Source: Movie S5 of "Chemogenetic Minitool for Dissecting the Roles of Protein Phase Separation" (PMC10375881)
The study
The authors build a drug-controlled tool for living cells from two small protein fragments, CEL (from cereblon) and ZIF (zinc finger 2 of Ikaros), designed to bind each other when lenalidomide is present. They use it to control how tagged proteins associate and are arranged inside cells.

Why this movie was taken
It is a basic test of the tool. HEK293 cells express two constructs, CEL-EGFP-HOTag3 and ZIF-EGFP-HOTag6. HOTag3 and HOTag6 are designed coiled coils that assemble into hexamers and tetramers. Both constructs carry EGFP, so green shows where both proteins are and cannot tell them apart. Lenalidomide is added during filming. The movie is a single-panel enlargement of a small area of a larger field (66 x 48 pixels). The printed clock, read as min:sec, runs from -00:15 to 21:20, about 5 s per frame; zero is presumably drug addition. No scale bar is visible in the first and last frames.

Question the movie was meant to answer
Does the distribution of the green proteins change after lenalidomide is added, and if so, how and when?

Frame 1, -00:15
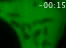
The HEK293 cell holds two populations of multivalent proteins that should largely ignore each other until lenalidomide arrives. The HOTag3 coiled coil gathers CEL-EGFP into hexamers, and HOTag6 gathers ZIF-EGFP into tetramers, so each assembly should display several copies of its binding domain. Lenalidomide sits in the cereblon-derived pocket of CEL and creates a surface that ZIF can grip. Because every assembly can then bind several partners, the drug should crosslink them into a network, and in similar HOTag-based designs such networks condense into droplets (PMC12632607). The experiment asks whether that happens here and how quickly.

Fifteen seconds before the clock's zero, the proteins are still dispersed. EGFP fills the cytoplasm smoothly, with no bright puncta, as expected if the separate oligomers are small and soluble. The round and elongated gaps in the signal are probably mitochondria, vesicles or other membrane-bound compartments that exclude the proteins. The smoother, gap-free region beside them is the brightest part of the cell, so it is probably organelle-poor cytoplasm. The nucleus is more likely the large, rounded dark area that the cytoplasm curves around: the oligomers should far exceed the 40–60 kDa often quoted for easy passage through nuclear pores (PMC9437005). Without a nuclear marker, an unlabelled neighbouring cell could look the same. Since both constructs carry EGFP, even signal rules out large visible clusters but not small complexes below the resolution of this coarse image.

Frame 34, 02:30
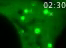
The dispersed oligomers have condensed, and they did so abruptly. For about two minutes after zero the cell showed no puncta, while its elongated organelles, probably mitochondria, kept shifting and bending. Then, between 02:05 and 02:30, several compact EGFP bodies of unequal size appeared across the cell. The protein between them dimmed as they formed, which fits recruitment from the existing soluble pool. A slighter fading had begun earlier and may be bleaching.

A lag followed by a sudden change suggests a threshold. Lenalidomide probably had to mix, enter the cell and occupy enough CEL sites; small crosslinked complexes could build up unseen until the network was large enough to separate from the cytoplasm. Scattered bodies suggest nucleation at many sites, with the larger ones perhaps starting earlier or already having fused, though no fusion is visible here. Their rounded outlines suit droplets, but at this resolution solid aggregates could look the same.

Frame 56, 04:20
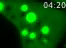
The condensed EGFP bodies now behave like liquid droplets: they merge and relax back to spheres. Of three bodies lying in a row at 02:50, two had become one round droplet by 02:55. That droplet then took in a small neighbour, looking elongated at 03:05 and round again by 03:10. It met a second droplet of similar size at 03:30; the pair formed a short capsule by 03:35 and a single large sphere by 03:45. Its diameter is roughly a quarter greater than either parent's, about what pooling two similar volumes predicts. This weakens the solid-aggregate alternative left open earlier, since rigid aggregates would tend to stick together and stay lumpy. The CEL–ZIF crosslinks probably break and re-form fast enough for the network to flow, with surface tension driving the rounding. Smaller pairs round within about 5 seconds and the larger pair within 15, as expected if relaxation time grows with droplet size.

Not every contact led to merging: a droplet that looked pear-shaped at 03:45 had a separate small neighbour by 03:55, so the two may only have overlapped in depth. The cytoplasm dimmed by another 15% or so up to 03:10 and then levelled off, while other droplets enlarged, consistent with continued recruitment, although bleaching or movement into focus could contribute. The large droplet barely grew after 03:45, so coalescence accounts for most of its size jump.

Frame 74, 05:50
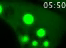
The droplets are now coarsening mainly by encounter rather than by new condensation. The smaller droplet beside the largest one touched it by 05:00, gave a snowman outline at 05:05, and by 05:10 only one sphere remained. A liquid network would do this within seconds, as CEL–ZIF crosslinks let go and re-form. Pooling these unequal volumes should widen the large droplet by only about a tenth, no more than its apparent size fluctuates, and no widening is seen, so size cannot confirm the merger. The small droplet could have slipped behind it, but it has not reappeared by 05:50, which favours fusion.

The surrounding cytoplasm dims by about a quarter over this interval, while the established droplets do not enlarge. Recruitment into the visible droplets therefore does not account for the loss; bleaching, a shift in focus or uptake by droplets outside this plane could. A faint body low in the view faded, then sharpened by 05:40, which fits drifting into focus better than fresh nucleation. The droplets keep shifting relative to one another, so further encounters remain possible.

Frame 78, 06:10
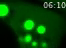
The droplets are being carried through the cytoplasm, which sets up new encounters, but no pair visibly merges. The largest droplet and its nearest sizeable neighbour move toward each other from opposite sides, mostly after 06:00, and the gap between them roughly halves. Opposed paths inside an almost stationary cell outline rule out simple stage drift. Local cytoplasmic flow or motor-driven organelle traffic could be pushing them, perhaps more readily than diffusion could move such large bodies. Both stay round and change little in size, so recruitment remains slow.

Another large droplet slides in from the adjacent cytoplasm, jumping between 06:05 and 06:10 toward a small dark, protein-excluding compartment. Part of it still lies out of view. The blurred body beside the large rounded dark area, probably the nucleus, resolves into a bright droplet and a faint companion, probably two that overlapped in depth rather than one splitting. A small droplet nearby dims, more likely from leaving focus than dissolving.

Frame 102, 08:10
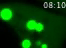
The condensates remain fluid, and encounter is now the slow step in their coarsening. Beside the large dark area that is probably the nucleus, the bright droplet and its faint companion draw into one elongated body by 06:40 and a wider, rounder one by 06:55, so they probably fused as surface tension drew the CEL–ZIF network round. The same body has a small extension at 07:50 and is compact again by 08:10, perhaps a second merger, though part of it lies out of view.

The central pair nearly touches several times without merging, at 06:40, 07:05 and 07:40–07:50, and is pulled apart again after the first two. At 08:10 their outlines overlap in a snowman shape, which could be the start of fusion or one droplet sliding over the other; rounding into a single sphere would settle it.

The large droplet that drifted in is a full sphere by 07:50. Of the small droplets, one fades while its neighbour brightens, suggesting movement in depth rather than dissolution. The surrounding cytoplasm dims by about 15% over these two minutes, more slowly than before, from some mix of bleaching and continued recruitment.

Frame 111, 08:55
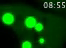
The central condensates had not begun to fuse at 08:10. Over the next half minute they slide apart, and by 08:40 a thin dim gap separates two intact spheres. Liquid droplets joined by a neck should be pulled together by surface tension, so the snowman outline was probably overlap at different depths. The larger one widens by about a tenth as they part while its partner keeps its size, which suggests its equator is moving into focus, although fusion out of view or some growth is possible. By 08:55 they look close to touching again, still round. A snowman outline alone is therefore weak evidence of merging, and the 05:10 fusion rests mainly on the smaller droplet's disappearance.

Transport continues: the large droplet that drifted in earlier closes about a third of its gap to the central pair. A small droplet brightens, dims and brightens again, as expected for bobbing through focus, while its neighbour leaves view. The dilute cytoplasmic pool looks unchanged.

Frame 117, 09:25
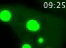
The two central condensates now probably fuse, after their earlier near misses. They still show a narrow cleft at 09:05, then draw into a snowman by 09:10. By 09:20 the cleft has filled on one flank and the pair forms a smooth egg, which shortens to a blunt oval by 09:25. Simple overlap should preserve the smaller sphere's curvature and the notch on both sides, so the filled cleft is better evidence than the snowman alone. The oval's average width also roughly matches the pooled volumes. A slight corner remains, so partial overlap is not excluded until it becomes a sphere.

Rounding is still incomplete 15 seconds after the snowman: the oval is about a quarter longer than wide, whereas the pair that met at 03:30 was already a sphere after that time. The network behaves as a viscous liquid, probably because many CEL–ZIF crosslinks must release and re-form before it flows.

The large droplet that had been approaching reverses, mostly after 09:10, and heads away, so its transport has no fixed direction. Dilute cytoplasmic signal holds steady.

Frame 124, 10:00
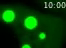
The central pair has truly fused, and the merged condensate has finished relaxing. Its blunt end rounds off by 09:35, and from 09:45 to 10:00 it stays a smooth sphere while moving about, with no notch and no second droplet emerging. Overlap in depth would probably have come apart, as it did before 08:40. From the 09:10 snowman to a near-sphere took about 25 seconds, longer than the 15 seconds or so of the slightly smaller fusion that began at 03:30. Size, viewing angle and when the neck actually opened could explain that, so it is weak evidence of thickening; the CEL–ZIF network clearly still flows some seven minutes after condensation.

Transport then speeds up abruptly. Between 09:55 and 10:00 the large droplet that had retreated moves back toward the merged sphere, which shifts to meet it; the gap between them shrinks by roughly 40% while the lower droplet and cell edge hardly move. Local flow or organelle traffic probably pushes them. The small droplet sharpens and widens by 09:35, more likely from entering focus than fresh recruitment, since the dilute pool looks steady.

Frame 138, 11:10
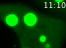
The condensates are still being shuffled through the cytoplasm, and transport repeatedly undoes encounters before contact. The merged sphere and the large droplet edge together until 10:25, separate abruptly by 10:35 to a gap wider than at 10:00, then converge again. By 11:10 the gap is about half its 10:00 value, but a dim strip still divides two round droplets, so the pair has not fused. Meanwhile the small droplet and the lower one shift the same way, away from the merged sphere, by 10:25. Shared motion of neighbours suggests local flow or organelle movement carrying them, rather than independent diffusion.

Neither large droplet changes much in size, yet the dilute EGFP signal brightens by roughly a sixth by 10:50 and the small droplet looks wider too. A shift in focus explains both together better than protein leaving the droplets, so there is no sign of net recruitment or dissolution. A faint body beside the small droplet from 10:20 may be a new arrival entering the focal plane. Across the dark boundary, a bright body glimpsed at 10:20 comes clearly into view at 11:10 in what is probably a neighbouring cell, suggesting condensation is not confined to this one.

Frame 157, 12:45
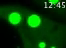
The two large condensates come into apparent contact twice without fusing, and the cytoplasm pulls them apart each time. They approach slowly until 11:30, then jump together: at 11:35 their outlines touch and a bright bridge of EGFP signal joins them, yet by 11:40 the bridge is fainter and by 11:45 a dim gap has reopened. They graze again at 12:00, when the smaller one swings sideways, and separate after 12:10. By 12:45 the gap is slightly wider than at 11:10. Both keep full round outlines throughout. The bridge is probably the blurred glow of two bright edges adding together rather than a neck, which surface tension should have widened. A film of cytoplasm, an organelle or a depth offset could have kept them apart, so these misses do not show that the network has hardened.

The cell itself is also shifting. Its border facing the neighbouring cell moves inward, and the small droplets move the same way, so a change in cell shape probably contributes to the transport. The faint small body sharpens by 11:40, supporting arrival in focus, then starts leaving view. Large-droplet sizes and the dilute pool change little. The neighbouring cell's body persists as a large, rounded condensate.

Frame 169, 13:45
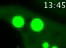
The cytoplasm keeps carrying the condensates around without bringing them together. The two large droplets spring apart by 12:55, widening their gap by roughly 40%, then drift back unevenly, so by 13:45 they are about as far apart as at 12:45. Both end up displaced in nearly the same direction by about half a droplet's width, which points to a shared carrier rather than attraction between them. The small droplet follows only the sideways part of that motion, and the neighbouring cell's condensate leaves view the opposite way by 13:05. Local flow or cell deformation therefore explains this better than stage drift alone.

Both large droplets stay round and keep their size, and the dilute EGFP pool looks steady. The small droplet also survives with no shrinkage beyond its focus flicker. In Ostwald ripening, large droplets grow at the expense of small ones; any such transfer is too slow to see here, leaving collision and fusion as the main visible coarsening route.

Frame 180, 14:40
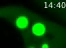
The two large condensates now swing around each other, because the cytoplasm carries them along different paths. The smaller one travels sideways toward its partner, much of it by 14:05, while the larger one sinks away from the outer cell border; each ends about a third of its diameter from where it began. The line joining them therefore tilts, which moving the whole cell or stage sideways would not do. The shared carrier I proposed at 13:45 explains at best part of their motion. Local flow, moving organelles or continued deformation of the border could each contribute.

Their gap narrows until 14:20, reopens by 14:30 and closes again by 14:40. The net gain is no larger than that swing, so they show no sustained attraction and do not touch. Both stay round and keep their size, with a steady dilute pool. At the edge of view, one small droplet flickers out and a faint body appears on the other side, more likely drifting in than newly condensing.

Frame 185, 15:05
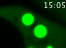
The two large condensates keep swinging around each other without meeting, so the cytoplasm sets their encounters more than any pull between them. The smaller one travels about half its diameter, sideways and toward the outer cell border, with the fastest step between 14:55 and 15:00. Its partner moves away from that border in the same step. Together they turn the line joining them by roughly 20 degrees.

The gap narrows by about a quarter by 14:55, then partly reopens by 15:05. A small droplet further inside the cell makes its own sideways jump earlier, between 14:45 and 14:50, while the large pair barely shifts sideways. Different timing and direction at neighbouring sites again rule out simple stage drift and suggest patchy local flow or individual organelles pushing nearby droplets.

Both large condensates stay round and keep their size against a steady dilute pool, so there is no sign of fusion or net recruitment. Without contact, this interval cannot test whether the CEL–ZIF network is still fluid.

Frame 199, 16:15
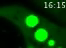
The cytoplasm separates the two large condensates, then brings them back, and a third droplet joins the line. The pair's gap widens by nearly half by 15:15, stays wide until 15:40, then falls slightly below its starting width by 16:05, still without a bridge. The line joining them tilts by about 15 degrees, swings back by 16:05 and tilts again by 16:15. The swing seen earlier is therefore a back-and-forth jostling rather than steady orbiting.

The small droplet at the lower edge comes fully into view and heads toward the larger condensate as that condensate shifts inward, cutting their gap by roughly two-thirds. From 15:50 to 16:05 it moves toward the outer border while the smaller of the large pair moves away from it. Such opposed motion fits patchy flow or organelle pushing, not stage drift or whole-cell movement.

All three remain round and separate, with no clear growth, so recruitment still looks near balance. Fusion now depends on contact, which has not happened.

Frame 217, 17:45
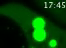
The CEL–ZIF condensates are still liquid about 14 minutes after they formed. A second small droplet enters from the lower edge by 16:30, joins the first into a peanut by 16:45, and a single droplet remains from 16:50. It is about a quarter wider than either parent, as pooling two equal volumes predicts, and it stays single through 17:45. This makes fusion much likelier than overlap in depth, and argues against hardening: merging within about 10 seconds is as quick as for similar small droplets soon after condensation.

The two large condensates finally meet too. Their gap shows no lasting change until 17:20, then closes almost completely by 17:25. For the next 15 seconds they sit side by side with a thin dim seam between them, perhaps a film of cytoplasm still draining. By 17:45 they form a snowman, and the line joining them has turned by roughly 20 degrees in that last step, so the cytoplasm probably pushed them together. The waist looks wider than two overlapping spheres would give, suggesting a growing fusion neck, but blur could fill the notches. Because an earlier snowman came apart, only rounding into one sphere would confirm this merger.

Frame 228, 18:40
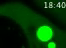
The two large condensates have truly fused, so the CEL–ZIF network is still liquid about 16 minutes after it first condensed. The waist between them fills by 17:55, leaving a smooth capsule that shortens and widens to a slight oval by 18:05 and is close to spherical by 18:15. It stays a single sphere through 18:40, about a quarter wider than either parent, as pooling two near-equal volumes predicts. This confirms that the 17:45 snowman was a fusion neck, not overlap in depth.

Elongation falls fast at first, then more slowly, as surface tension works against internal viscosity. Rounding takes roughly 20–30 seconds, similar to the earlier large fusion, so bond exchange shows no clear slowdown. Contact, not merging, remains the slow step.

The merged sphere and the small droplet approach after 18:05, separate by 18:30 and end at less than half their starting gap, still apart. The dilute pool looks steady.

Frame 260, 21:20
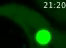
The CEL–ZIF condensate left by the last fusion persists as a stable, smooth sphere to the end, with no new merger in view. The small droplet probably escapes rather than fuses: by 19:05 its gap to the sphere has nearly tripled, and by 19:35 it has left the view. The sphere then drifts inward by about a fifth of its diameter, and the outer cell border ends up shifted roughly the same way, so cell deformation or whole-cell drift probably carries it.

The sphere does not grow. Its apparent diameter falls by about 6%, and the dilute EGFP signal dims slightly; bleaching or a small focus change explains both better than recruitment or dissolution.

The movie therefore answers its question: about two minutes after zero, dispersed proteins condense abruptly into liquid droplets that coarsen by collision and last at least 19 minutes. Without a drug-free or washout control here, dependence on lenalidomide and reversibility are untested.

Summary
The HOTag3 and HOTag6 coiled coils make CEL-EGFP and ZIF-EGFP multivalent, and lenalidomide should crosslink them into a network. At -00:15 the proteins were dispersed through the HEK293 cytoplasm, excluded from probable organelles and from a large rounded dark area that is probably the nucleus. They stayed dispersed for about two minutes after zero, then condensed abruptly between 02:05 and 02:30 into scattered bodies while the surrounding pool dimmed. That lag probably combines drug entry with build-up of small complexes to a threshold.

The bodies behaved as liquid droplets. Small ones fused and rounded within about 5–10 seconds, as by 02:55, 03:10 and 16:50; larger pairs took about 15 seconds at 03:30–03:45 and 20–30 seconds at 09:10–09:40 and 17:45–18:10. Some apparent contacts came apart, as at 08:10 and 11:35. The dilute signal kept falling until about 08:00, to less than half its starting level, partly through bleaching or focus. After about 04:20 individual droplets showed little sustained growth between mergers, so collision drove most visible growth. Cytoplasmic motion repeatedly brought droplets together and separated them. One smooth sphere remained in view at 21:20.

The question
Yes, the distribution changes: diffuse EGFP fusion proteins become bright, round condensates about two minutes after zero, and these coarsen by fusion and persist for at least 19 minutes. The movie answers how and when clearly. The frames at -00:15 and 02:30 bracket the change; 03:05–03:45, 09:10–10:00 and 17:45–18:15 show liquid fusion; 21:20 shows persistence.

It answers only partly whether lenalidomide is the cause. The timing supports it, but zero is only presumed to be drug addition and this movie has no drug-free or washout control. The paper's washout movie (Movie S7) helps: similar droplets shrink from its start and are almost gone by 05:30, as expected if the drug holds them together. Shared EGFP also cannot prove that both proteins enter each droplet, and the droplets are too bright on this display to measure how much protein they hold.

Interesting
1. The network did not visibly harden: allowing for droplet size, the fusion at 17:45 relaxed about as fast as the one at 03:30, though the one at 09:10 was somewhat slower. Crosslinks probably keep exchanging. Fairly sure for this time span; test with photobleaching recovery and fusion timing over hours.

2. Droplets moved in jumps, often in opposed directions, and near misses outnumbered large fusions. Contact, rather than merging, seems to limit coarsening, with patchy flow, organelles or cell deformation moving the droplets. A pair could also sit almost touching for 15 seconds, as at 17:25–17:40, so draining the cytoplasm between them may add delay. Confident of the motion, unsure of its cause; label mitochondria and microtubules, and compare with nocodazole or actin inhibitors.

3. The cell's outer border moved inward, noted from about 12:45, and by 21:20 the cytoplasm was a narrowed, curved strip around the large dark area, probably the nucleus. This could be ordinary motility, focus drift or a response to drug or condensates. Low confidence; image membrane and nuclear markers in three dimensions, with drug-only cells and cells given vehicle as controls.

